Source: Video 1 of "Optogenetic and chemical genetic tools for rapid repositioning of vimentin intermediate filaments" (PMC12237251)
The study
The authors build tools that couple vimentin filaments to microtubule motors on demand, using a drug or light, and examine what this does to vimentin and to other cell structures over minutes to an hour.

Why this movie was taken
It is a live test of the drug-based tool. A COS-7 cell co-expresses vimentin tagged with mCherry and FKBP (Vim-mCh-FKBP) and a minus end-directed moss kinesin-14 motor fused to FRB and BFP (FRB-BFP-GCN4-ppKin14). Rapalog makes FKBP and FRB bind each other, so the motor can attach to the tagged vimentin. Only the Vim-mCh-FKBP channel is labelled in the movie; contrast is inverted, so dark means more tagged vimentin. The motor is not shown. Single panel, spinning disc confocal, 70 min in total; rapalog is added at 10 min and marked "+ Rapalog". The clock is hh:mm:ss. Scale bar 10 µm.

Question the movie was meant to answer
Does the distribution of vimentin in the cell change after rapalog is added, and if so how, where and how fast?

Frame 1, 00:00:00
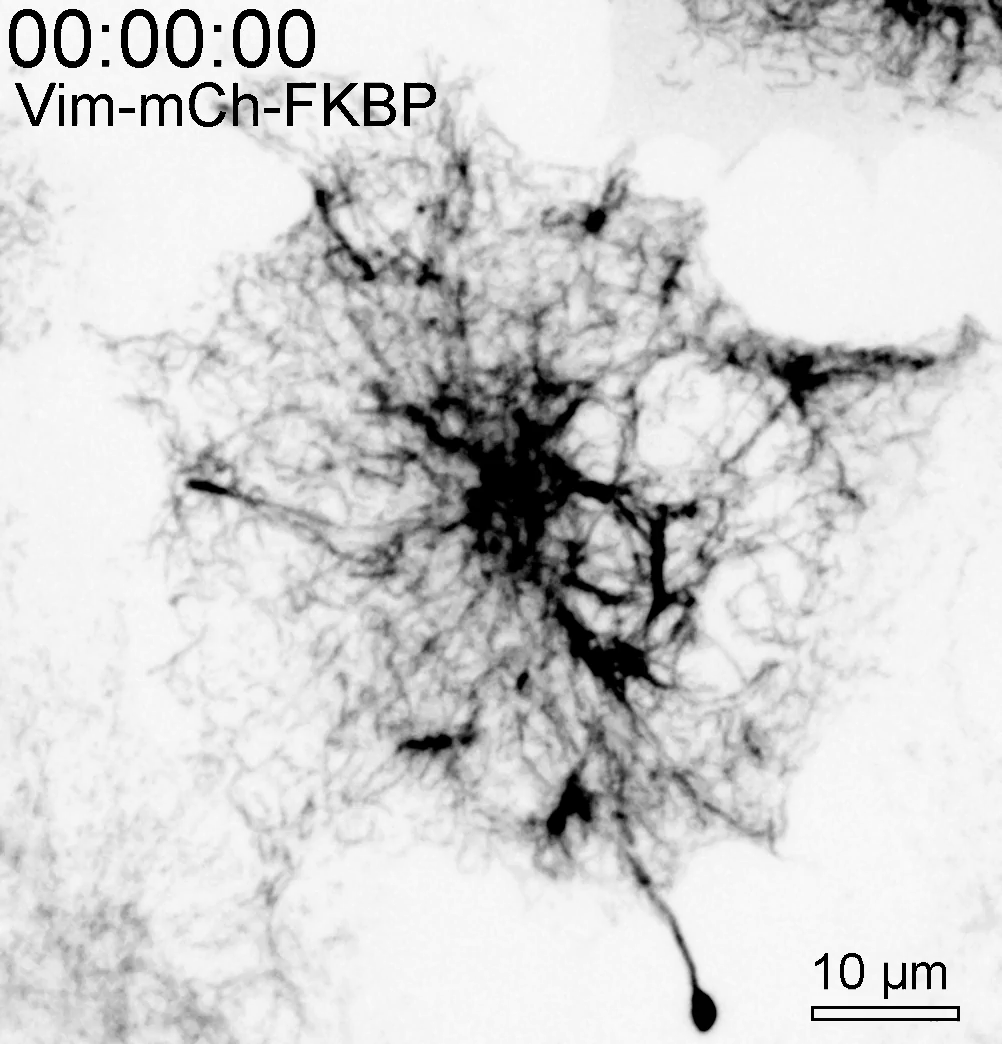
Vimentin forms long, flexible, non-polar filaments, so motors get no direction from the filament itself. Direction comes from microtubules, which in COS-7 cells are mostly arranged with minus ends near the centrosome and plus ends outward. In other work, kinesin-1 carries vimentin outward and dynein carries it inward, while crosslinks to actin and microtubules through proteins such as plectin help hold the network open.

Here the FRB-tagged kinesin-14 should have no strong link to vimentin until rapalog joins it to FKBP. The test is whether recruited minus end-directed motors can then overcome outward transport and anchoring and pull the network inward.

Ten minutes before the drug, the network is still extended: fine, wavy filaments reach almost to the cell margin on all sides and converge on a dense central hub, probably near the centrosome. Thick bundles leave the hub, and compact aggregates lie in the periphery, perhaps promoted by overexpression. Vimentin also fills a thin process ending in a bulb, possibly a retraction fibre. Filaments skirt several rounded, vimentin-poor areas beside the hub, which could be nuclear lobes or large vacuoles. Because a central concentration already exists, the informative readout will be loss of peripheral filaments along with growth of the hub.

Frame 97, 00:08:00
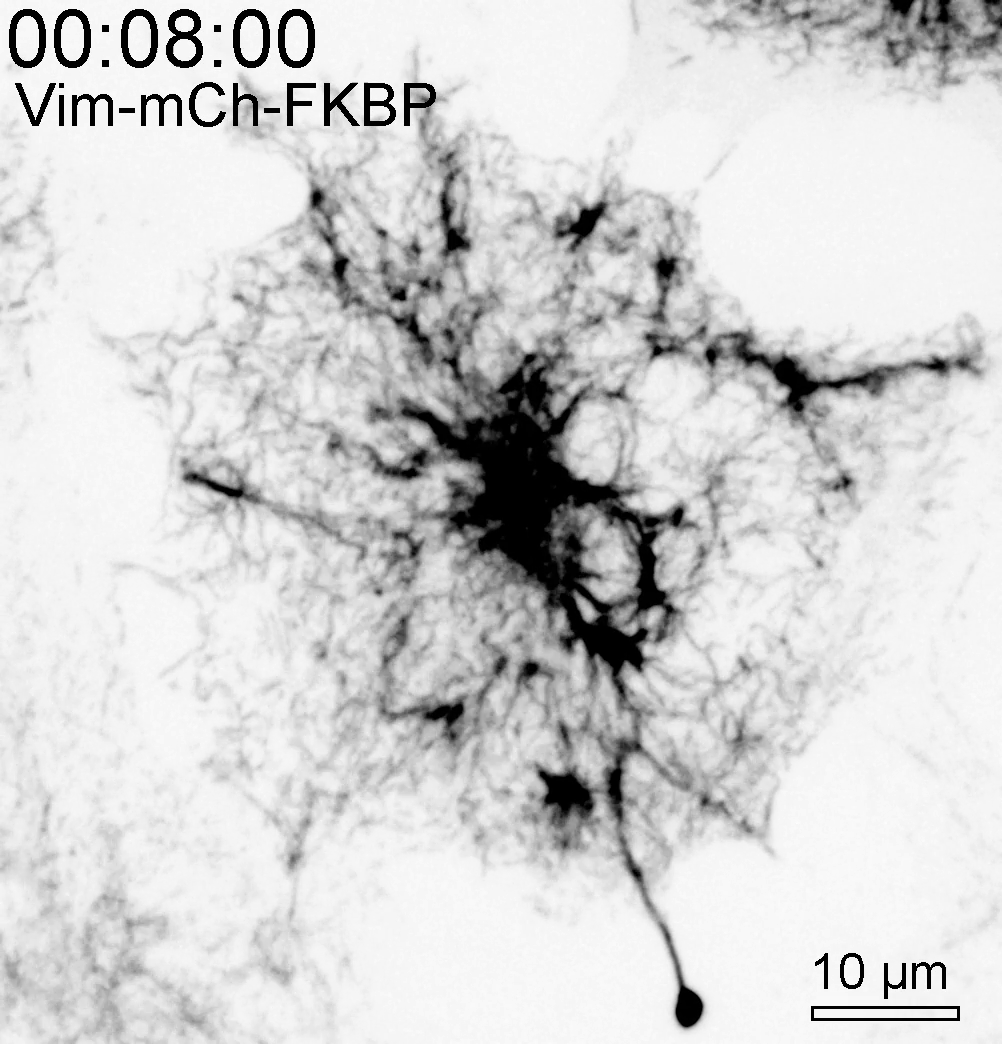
Before any drug, the vimentin network remodels without collapsing. Over these 8 minutes, fine filaments keep changing course and bundles shift and reshape by a micron or two, yet the network still reaches nearly to the cell margin on every side and fills as much of the periphery as before. Endogenous kinesin-1 and dynein probably supply opposing pulls, with actin flow and crosslinkers adding drag.

The balance is not perfectly static. The elongated aggregate on the lower left creeps about 2 µm hubward (roughly 4 nm/s) and the bulb moves in by about 0.5 µm, so some pieces feel a slow inward bias, while the upper clumps and the aggregate near the bulb's process move well under 1 µm. The central hub also spreads toward the thick bundle beneath it. This could reflect the same bias, lateral bundling or a small focus change; weak rapalog-independent motor effects cannot be excluded. A drug response must therefore exceed this drift.

Fine filaments now cross parts of the larger clear areas farther from the hub, making mobile vacuoles or gaps in the network more likely there than nuclear lobes.

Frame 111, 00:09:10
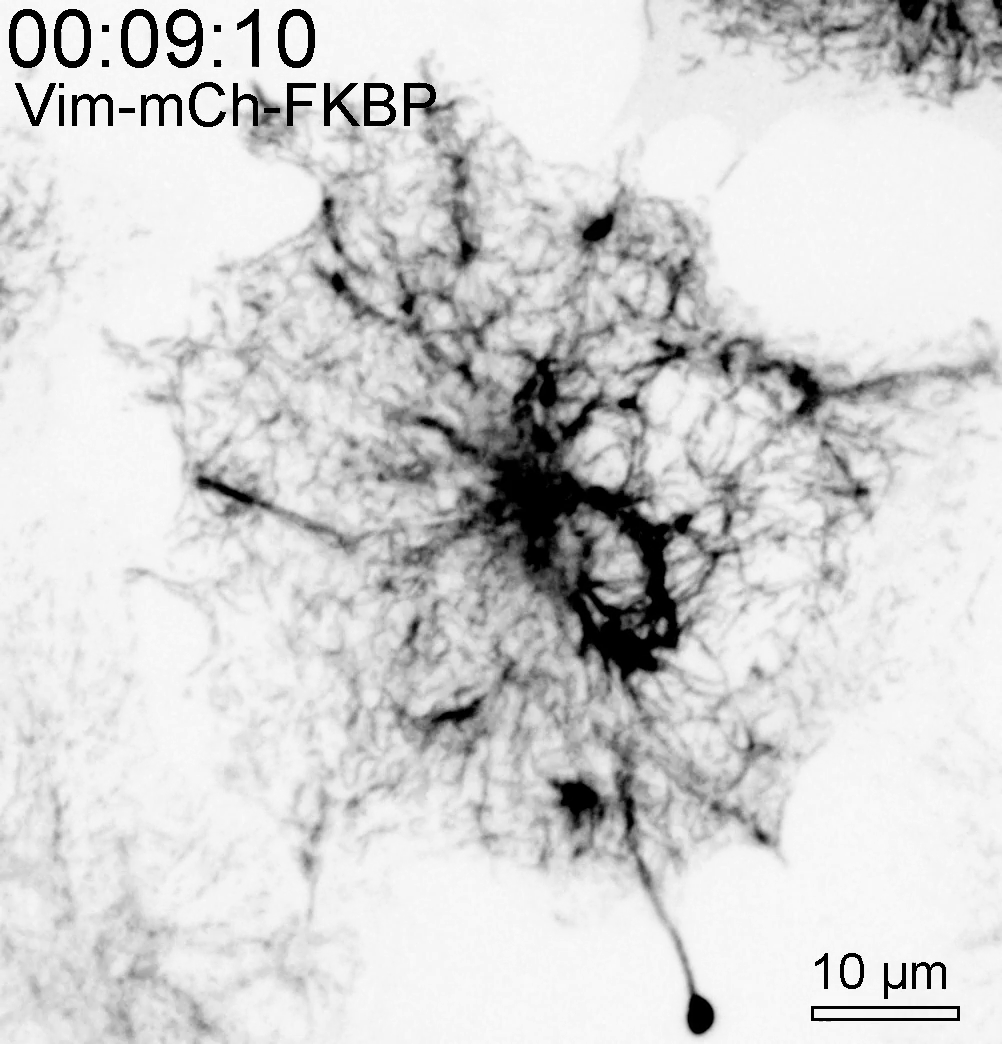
The vimentin network stays extended with no net inward transport, as expected while the FRB-tagged motor has no rapalog to link it to FKBP. Filaments still reach the margin on every side, and the peripheral aggregates and the bulb-tipped process keep their places relative to the cell body.

The hub does look smaller and looser, opening into separate strands, while a thick vimentin bundle beside it shows more clearly as a cage around a rounded, vimentin-poor area. The change builds over about 40 s, starting as the whole field, neighbours included, jumps by about 1 µm, and the lower-left neighbour's filaments blur slightly over the same minute. A shift to another focal plane therefore explains it better than hub disassembly. It also means that the earlier spreading of the hub is weak evidence for a general inward bias.

The cage bounds a space only about 5 µm wide, small for a whole COS-7 nucleus, so a vacuole or nuclear lobe is more plausible. Peripheral clearance remains a safer drug readout than hub density.

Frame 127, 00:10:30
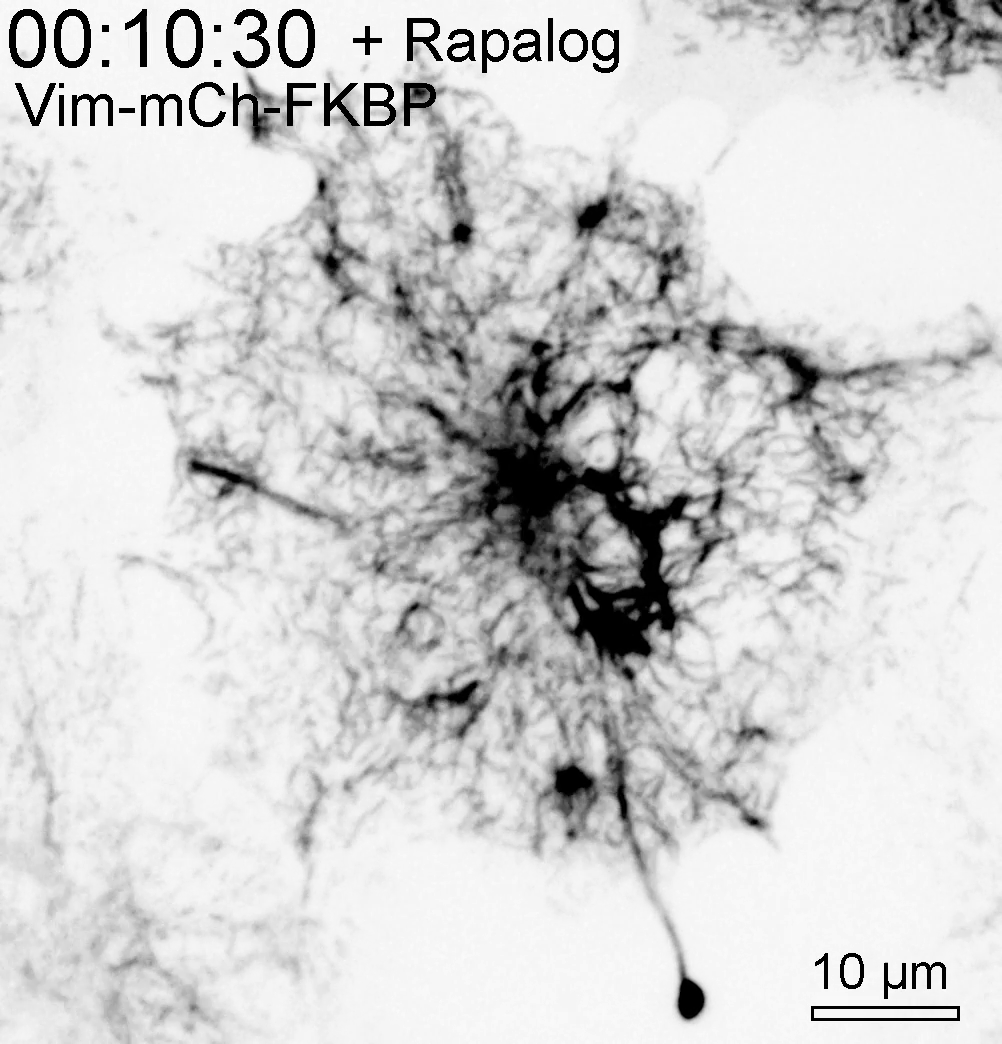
Half a minute after rapalog, the vimentin network has not begun to collapse: filaments still reach the margin on every side. The peripheral aggregates, the rod-like bundle and the bulb-tipped process keep their distances from the hub. All of them move about 1 µm the same way, along with the neighbouring cell, so this is stage drift rather than motor transport.

The hub again looks more compact, its lower flank thins and some peripheral bundles appear reduced to knots, but these changes match a slight focus change and cannot yet be credited to the motor.

A lag is expected. Rapalog must enter the cell and bridge FKBP to FRB, and enough motors must collect on each filament to beat anchoring and outward transport. In other work, moss kinesin-14 dimers are poorly processive alone but move cargo well in teams, so vimentin's many FKBP sites probably matter.

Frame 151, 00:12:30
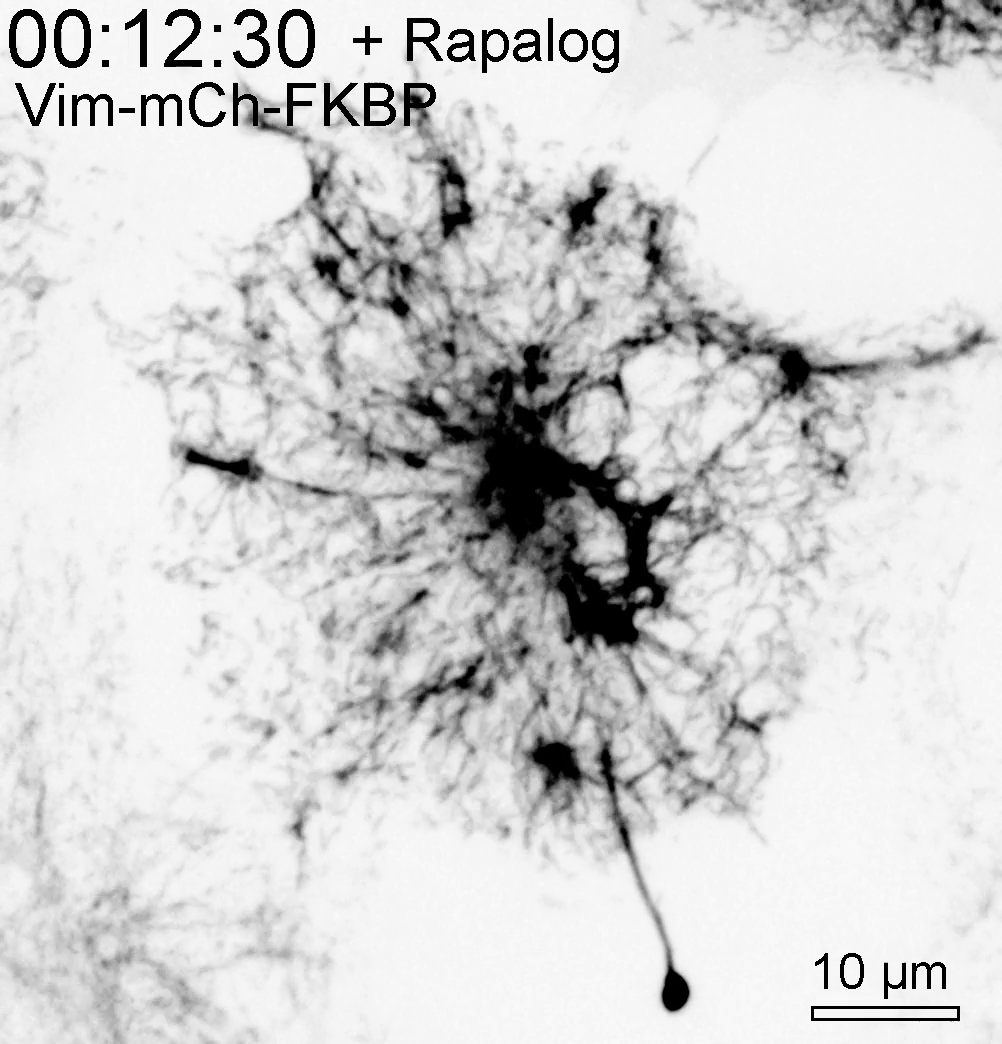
The vimentin network has begun to respond: between about 1.5 and 2.5 min after rapalog, filaments below the hub come under inward pull and align, while the outermost network has thinned by only about a tenth. Curled filaments straighten into streaks aimed at the hub. There, a small loop opens into a line and a transverse clump stretches into a hubward strand. The hub thickens and spreads, while peripheral filaments gather into coarser knots. A focus change could darken the hub but would not reorient filaments radially. In this sector the alignment exceeds anything before the drug; elsewhere it is still within the earlier range, so the response starts locally.

Recruited kinesin-14 teams are probably walking toward minus ends near the hub, making vimentin follow the radial microtubule tracks. Transport begins alongside alignment: after allowing for drift, the aggregate near the bulb-tipped process moves about 1.4 µm inward in 2 min, whereas the upper clumps and the bulb barely move. Anchoring still resists elsewhere, and filaments reach most of the margin. The process's connection toward the hub thins, suggesting that tension is separating mobile filaments from held ones.

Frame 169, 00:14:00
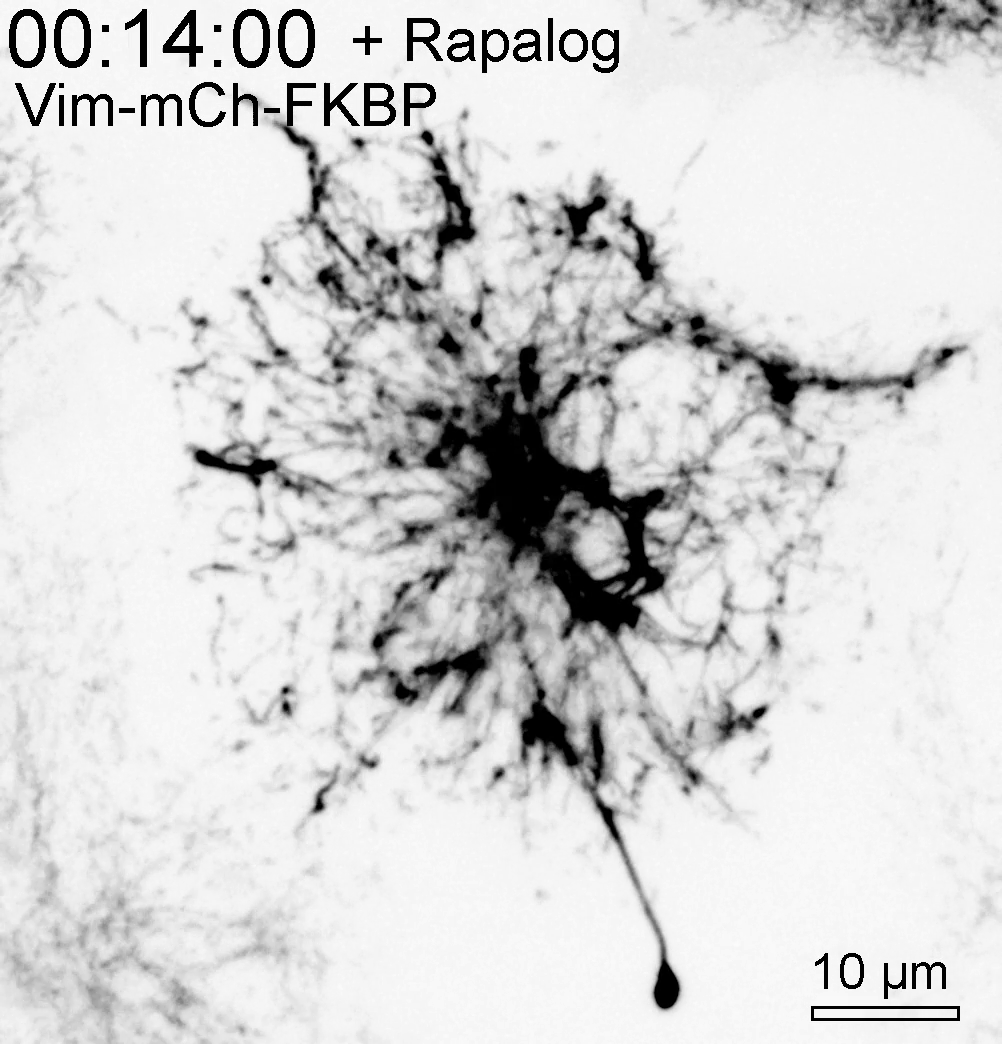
Inward transport of vimentin now spreads to more of the cell, as expected if teams of recruited kinesin-14 outpull outward transport and anchoring. The outermost network has lost about two-fifths of its coverage: filaments withdraw by about 2 µm along the right margin, while the lower-left margin thins to scattered strands and knots, and the hub thickens toward the bundle caging the rounded space. Allowing for drift, the aggregate near the bulb-tipped process moves about 2.3 µm hubward in 90 s, and the left rod-like bundle follows at about half that speed. The aggregate's roughly 25 nm/s is far below the 460 nm/s or so of another moss kinesin-14 on its own [PMC8298521], probably because an entangled, crosslinked network adds drag.

Retraction is uneven. Upper peripheral clumps shift inward only slightly and remain peripheral, and vimentin in the right-hand arm condenses into a beaded strand. The bulb still lags, yet a taut strand now joins its process to the hubward-moving aggregate, so the process is tethered rather than separating, as I suggested earlier. The caged space persists and narrows only slightly, so its contents may resist compression.

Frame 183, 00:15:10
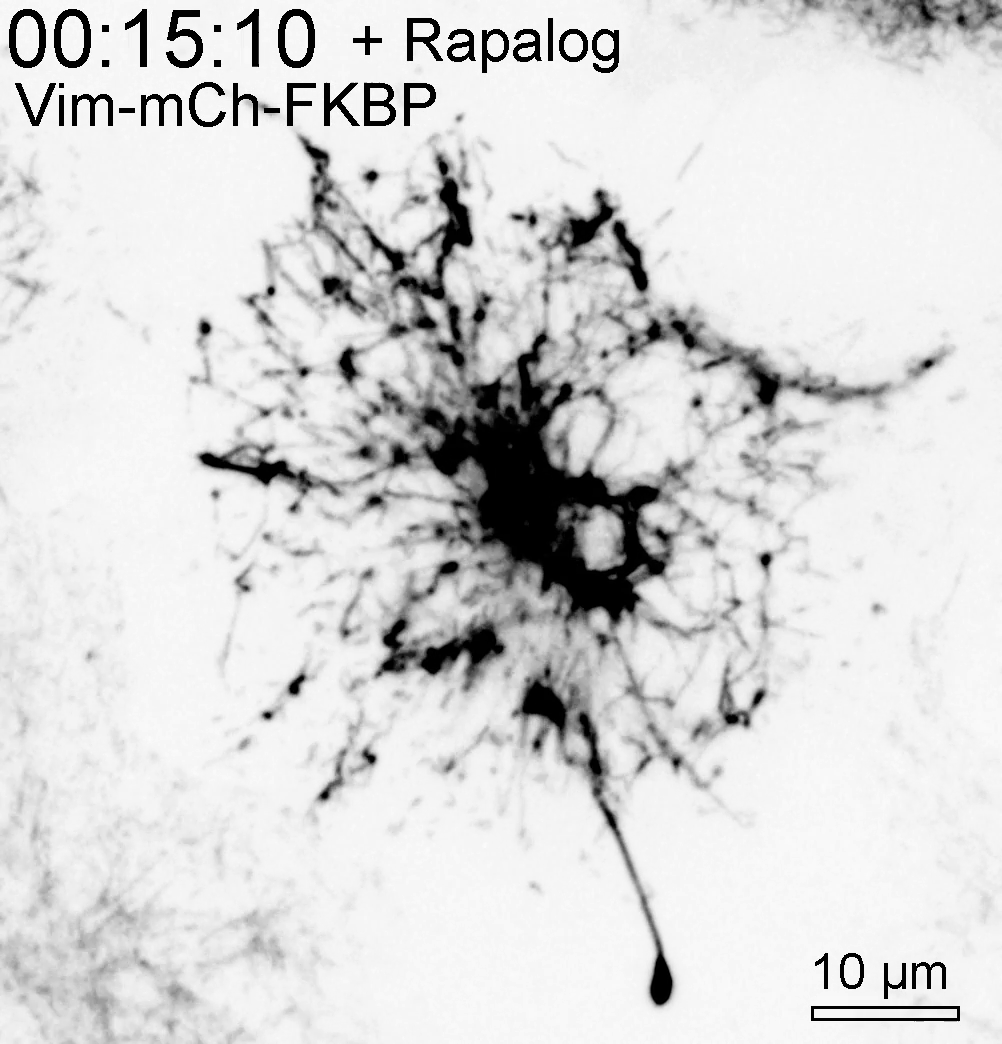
Recruited kinesin-14 is now moving vimentin mainly as discrete clumps and short strands, as the continuous mesh between them breaks up. Fine filaments thin out and coarser knots stand out across the left and lower cytoplasm. Pulling probably bundles neighbouring filaments, and may also sever them, so they travel as units.

The aggregate near the bulb-tipped process moves about 1.6 µm hubward in 70 s, roughly its earlier speed, and appears to part from the process's main strand. The bulb barely moves, so the tether has apparently slipped or broken. The bundle below and left of the hub also advances by 1-1.5 µm, whereas the left rod and upper clumps move little, so local anchoring still seems to set the pace.

Meanwhile the hub becomes more solid, and vimentin closes in around the caged space, which shrinks noticeably. This weakens my suggestion that its contents resist compression, although gradual infilling would look similar. The right arm's vimentin loses its beading and fades, through either inward loss or a focus change.

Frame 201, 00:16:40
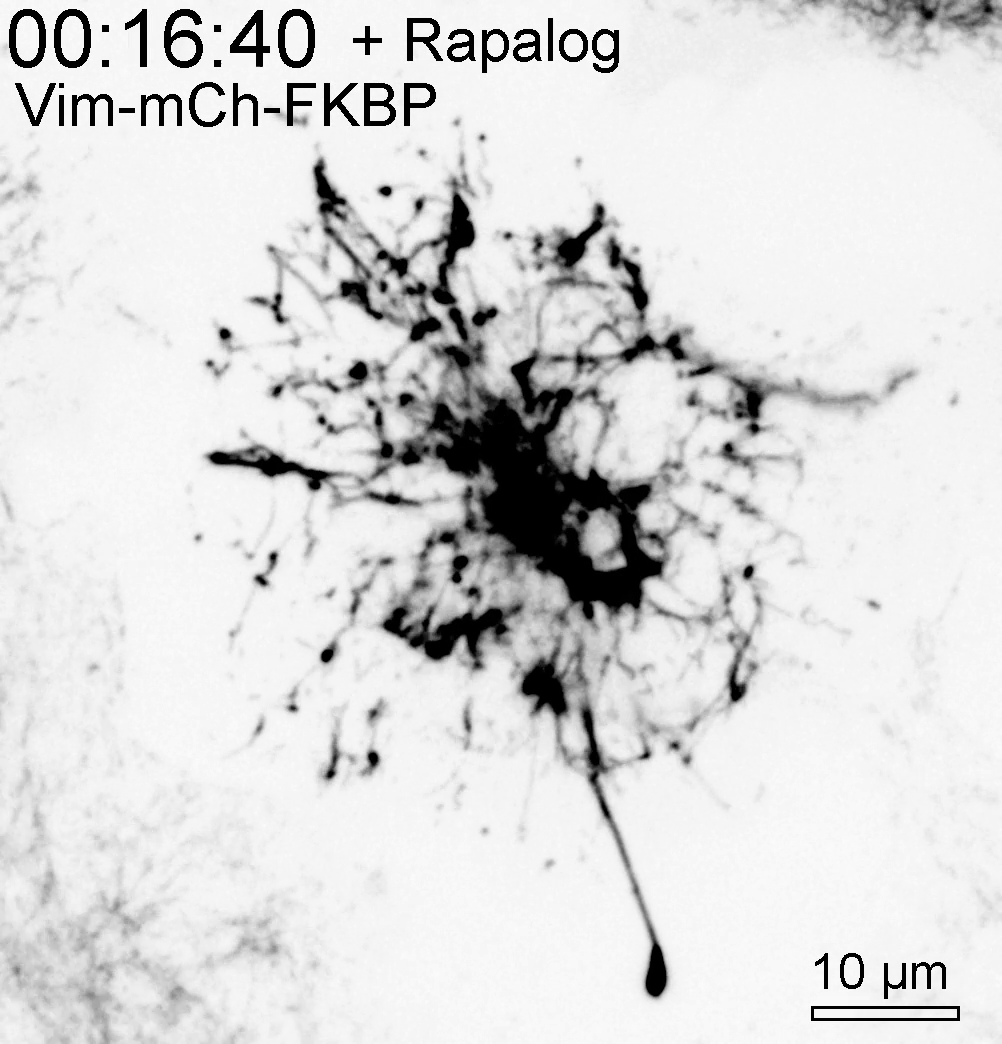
Anchors at the periphery are giving way, so kinesin-14 pulling now draws in vimentin that had resisted. The upper peripheral clumps, which had lagged, move about 1-1.5 µm hubward in 90 s, roughly 15 nm/s, and have been speeding up step by step, while the neighbouring cells barely shift. A lower-left knot covers about 3 µm, but the left rod advances only about 0.5-0.8 µm, so resistance remains local. The mesh between knots keeps thinning, especially on the left, consistent with bundling or breakage releasing pieces that travel separately.

The vimentin tip in the right arm withdraws by about 2.5 µm, favouring inward loss there, although the strand's blur suggests some defocus too. The bulb also moves in by under 1 µm, so its process probably still carries some tension through its main strand, even if the aggregate's tether has slipped.

Incoming vimentin thickens the cage, whose space narrows further. Filaments above the hub bow or stretch tautly around the larger clear area, which probably acts as an obstacle that deflects them.

